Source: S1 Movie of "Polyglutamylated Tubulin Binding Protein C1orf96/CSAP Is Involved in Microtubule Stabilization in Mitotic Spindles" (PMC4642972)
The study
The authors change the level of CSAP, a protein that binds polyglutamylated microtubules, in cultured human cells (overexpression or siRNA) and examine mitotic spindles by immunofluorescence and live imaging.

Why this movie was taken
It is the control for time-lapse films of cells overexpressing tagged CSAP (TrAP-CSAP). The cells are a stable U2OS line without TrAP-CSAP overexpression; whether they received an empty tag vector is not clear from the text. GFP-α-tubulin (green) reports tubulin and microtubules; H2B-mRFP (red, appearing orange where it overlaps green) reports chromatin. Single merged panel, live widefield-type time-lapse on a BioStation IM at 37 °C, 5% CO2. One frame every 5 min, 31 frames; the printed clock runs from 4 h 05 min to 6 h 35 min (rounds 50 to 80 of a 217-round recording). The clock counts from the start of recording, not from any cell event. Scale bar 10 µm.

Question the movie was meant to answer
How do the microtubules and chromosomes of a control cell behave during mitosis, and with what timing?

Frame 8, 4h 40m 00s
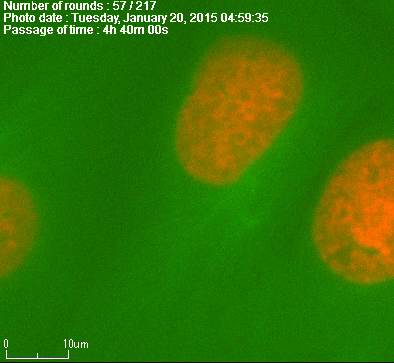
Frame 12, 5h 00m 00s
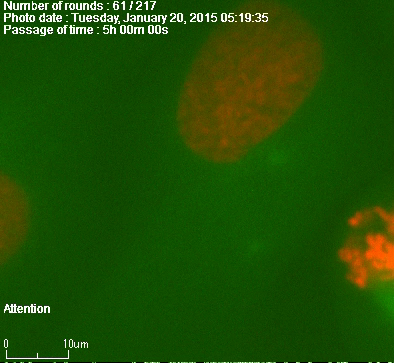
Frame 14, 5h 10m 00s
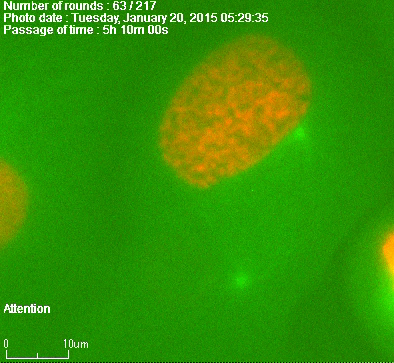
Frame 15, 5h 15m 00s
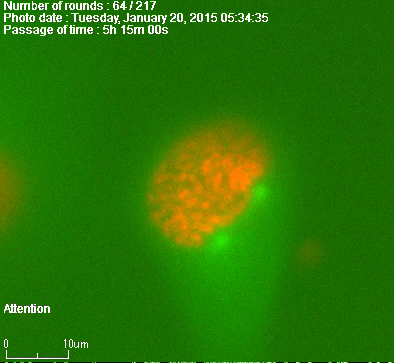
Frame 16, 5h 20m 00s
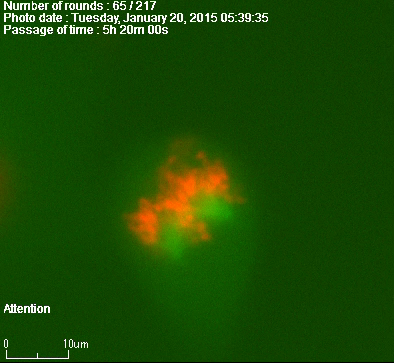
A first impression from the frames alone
Centrosomes part to about 25 µm, collapse to about 10 µm in one interval, then separate again. Seen: the foci separate steadily from 4h35 to about 25 µm at 5h10, are about 10 µm apart at 5h15, 9-10 µm at 5h20 and about 14 µm on opposite sides of the chromatin at 5h25. Between 5h10 and 5h15 the near focus travels about 11 µm with the nucleus (about 12 µm), while the far focus travels about 7 µm the other way, so both converge on a point between them. Known: kinesin-5 separates centrosomes and dynein at the envelope can recapture them. Inference: the convergence coincides with cell retraction, so cytoplasmic collapse may erase early separation and force a second round after envelope breakdown. Early separation would then not fix final spindle geometry.

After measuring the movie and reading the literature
A stray centrosome rejoins the nucleus during rounding
In one control dividing human cell (1 of 1 that could be followed), one of the two future spindle poles lay about 16 µm from the nucleus and five minutes later was back at its surface, in the same interval in which the cell drew in and its nuclear envelope opened, leaving the poles an ordinary 10 µm apart; what moved it is not tested.

What cannot be tested comes first: frames are 5 minutes apart, the upper cell edge is hidden before 5h15, and there is no depth or perturbation. The order of rounding, envelope breakdown and convergence, and so the cause, stays open. All of this rests on one cell.

The observation holds. Two tubulin foci part from 4.4 µm at 4h35 to 25.7 µm at 5h10, then lie 10.0 µm apart at 5h15. Both are compact after the fall, though a little broader; a 24 µm tilt is very unlikely. Fig 2A shows the same two frames as -5' and 0'.

Positions relative to the nucleus change the meaning. From 4h55 the near focus stays within 3.5 µm of the nuclear contour; the far one lies 12-16 µm away and then 1.6 µm away, whatever threshold is used. So the 25 µm reflects a detached centrosome. The angle between the foci around the nucleus is about 70° before and 67° after. The endpoint is ordinary: 9.8±1.0 µm at breakdown in U2OS. On these grounds the fall need not have erased useful separation.

Several measurements cut the other way. The angle was only about 33° one frame earlier and rises to 91° one frame later; the aster peaks shorten further to 7.8 µm; the axis swings from 112° to 145°, then 116°, and 93° by 5h35. Separation clearly continues after breakdown, as the first reader said. That is usual in prometaphase, and one cell cannot show whether early separation matters for final geometry.

On cause, the nucleus and the upper cell side move at least 12 µm toward the stray focus as the cell draws in. I think retraction carried the nucleus there, at about even odds. But tubulin has entered the nucleus by 5h15 (0.27 to 1.12), so recapture by dynein or loss of outward force at breakdown remain possible.

The return of a detached focus is seen in 0 of 3 other movies; two have no trackable pair. S4 shortens from 9.1 to 3.8 µm, but its foci lie over the nucleus and follow the shrinking chromatin, so it is not the same event.

The paper pictures the event without comment. Envelope tethering by dynein in U2OS, reversible separation and correction of detachment by mitotic entry after LINC disruption are known. What remains is a control cell with one focus 16 µm adrift that still makes a bipolar spindle and is in anaphase 25 minutes after the frame called breakdown, within the paper's 22.9±4.9 minutes. It is a single instance of a known kind.

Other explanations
1. Tilt of a constant 25 µm pair out of plane: about 3%. It needs about 24 µm of height difference; both foci are similarly compact in frame 15. Against my view: both are somewhat broader than in frame 14 (2.4-2.5 against 1.8-2.1 µm), so a small tilt or larger asters are possible. No z data.
2. Splice, stage or wrong-cell artefact: about 1%. Clock and round numbers run on, and Fig 2A shows the same pair of frames as -5' and 0'. A stage shift cannot alter the distance between foci.
3. Dynein/microtubule recapture independent of rounding: about 25% as main driver. For: the focus ends at the envelope, where dynein holds centrosomes in U2OS (PMC2850381). Against: nucleus, near focus and upper cell side travel together.
4. Loss of outward kinesin-5 force, or chromatin compaction, at NEBD: about 15%. For: tubulin is in the nucleus by frame 15; S4 shortens in step with its chromatin mass; aster peaks shorten further in frame 16. Against: it does not explain a 12 µm nuclear displacement.
5. Retraction erases separation and a second round sets the geometry: about 10%. For: the angle grows from 67° to 91° after breakdown and the axis swings. Against: normal 10 µm endpoint and unchanged angle across the fall.

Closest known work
Nearest: PMC10791920 (passages read): when the LINC complex is disrupted, centrosomes come off the envelope in prophase and the displacement decreases as cells enter mitosis. Same: detachment corrected by breakdown. Differs: RPE-1 and perturbed; not seen in unmanipulated RPE-1. It also reports that U2OS place centrosomes poorly and that changing rounding does not restore this, which speaks mildly against a leading role for rounding.
PMC2850381 (passages read): in U2OS, envelope dynein holds centrosomes to the nucleus; after dynein or BICD2 loss they detach; distance at NEB 9.8±1.0 µm. Differs: control prophase centrosomes are always very close to the envelope; detached ones in dynein-depleted cells remain apart at NEB.
PMC7262599 (passages read): U2OS separation is reversible, ~10 µm at NEBD, collapse after Eg5 inhibition, separation beyond the envelope border when the opposing force is lost. Differs: drug-induced, before breakdown.
PMC6400558 (passages read): Hook2 loss detaches centrosomes without changing bipolar spindle formation.
PMC5778756 and PMC4490568, passages read: microtubule loss at permeabilisation; forces opposing Eg5. No collapse found in the passages.
PMC13258745 (not opened; search summary): perinuclear actomyosin contracts after NEBD.
Left as new: one control U2OS cell with a focus 16 µm adrift that is back at the nucleus within 5 min of rounding/NEBD.

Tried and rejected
Spindle length by a global half-maximum mask gave 17-34 µm because it picked up cytoplasm and screen text; replaced by a local mask. Row-wise cell edges were corrupted by the neighbour and burnt-in text, so no contraction factor is claimed. The column-wise search for the upper cell edge found the nuclear rim in frames 12-14, so only a lower bound on its movement is given. Automatic peak finding in S4 was confused by the nuclear rim; positions were refined from seeds. The left neighbour is a poor stage reference because it changes shape and defocuses. Angles for frames 10-13 are affected by text over the top of the nucleus; threshold checks do not remove that bias. My first draft used S4 as a milder repeat; its shortening follows chromatin shrinkage, so it is no longer counted as the same event.

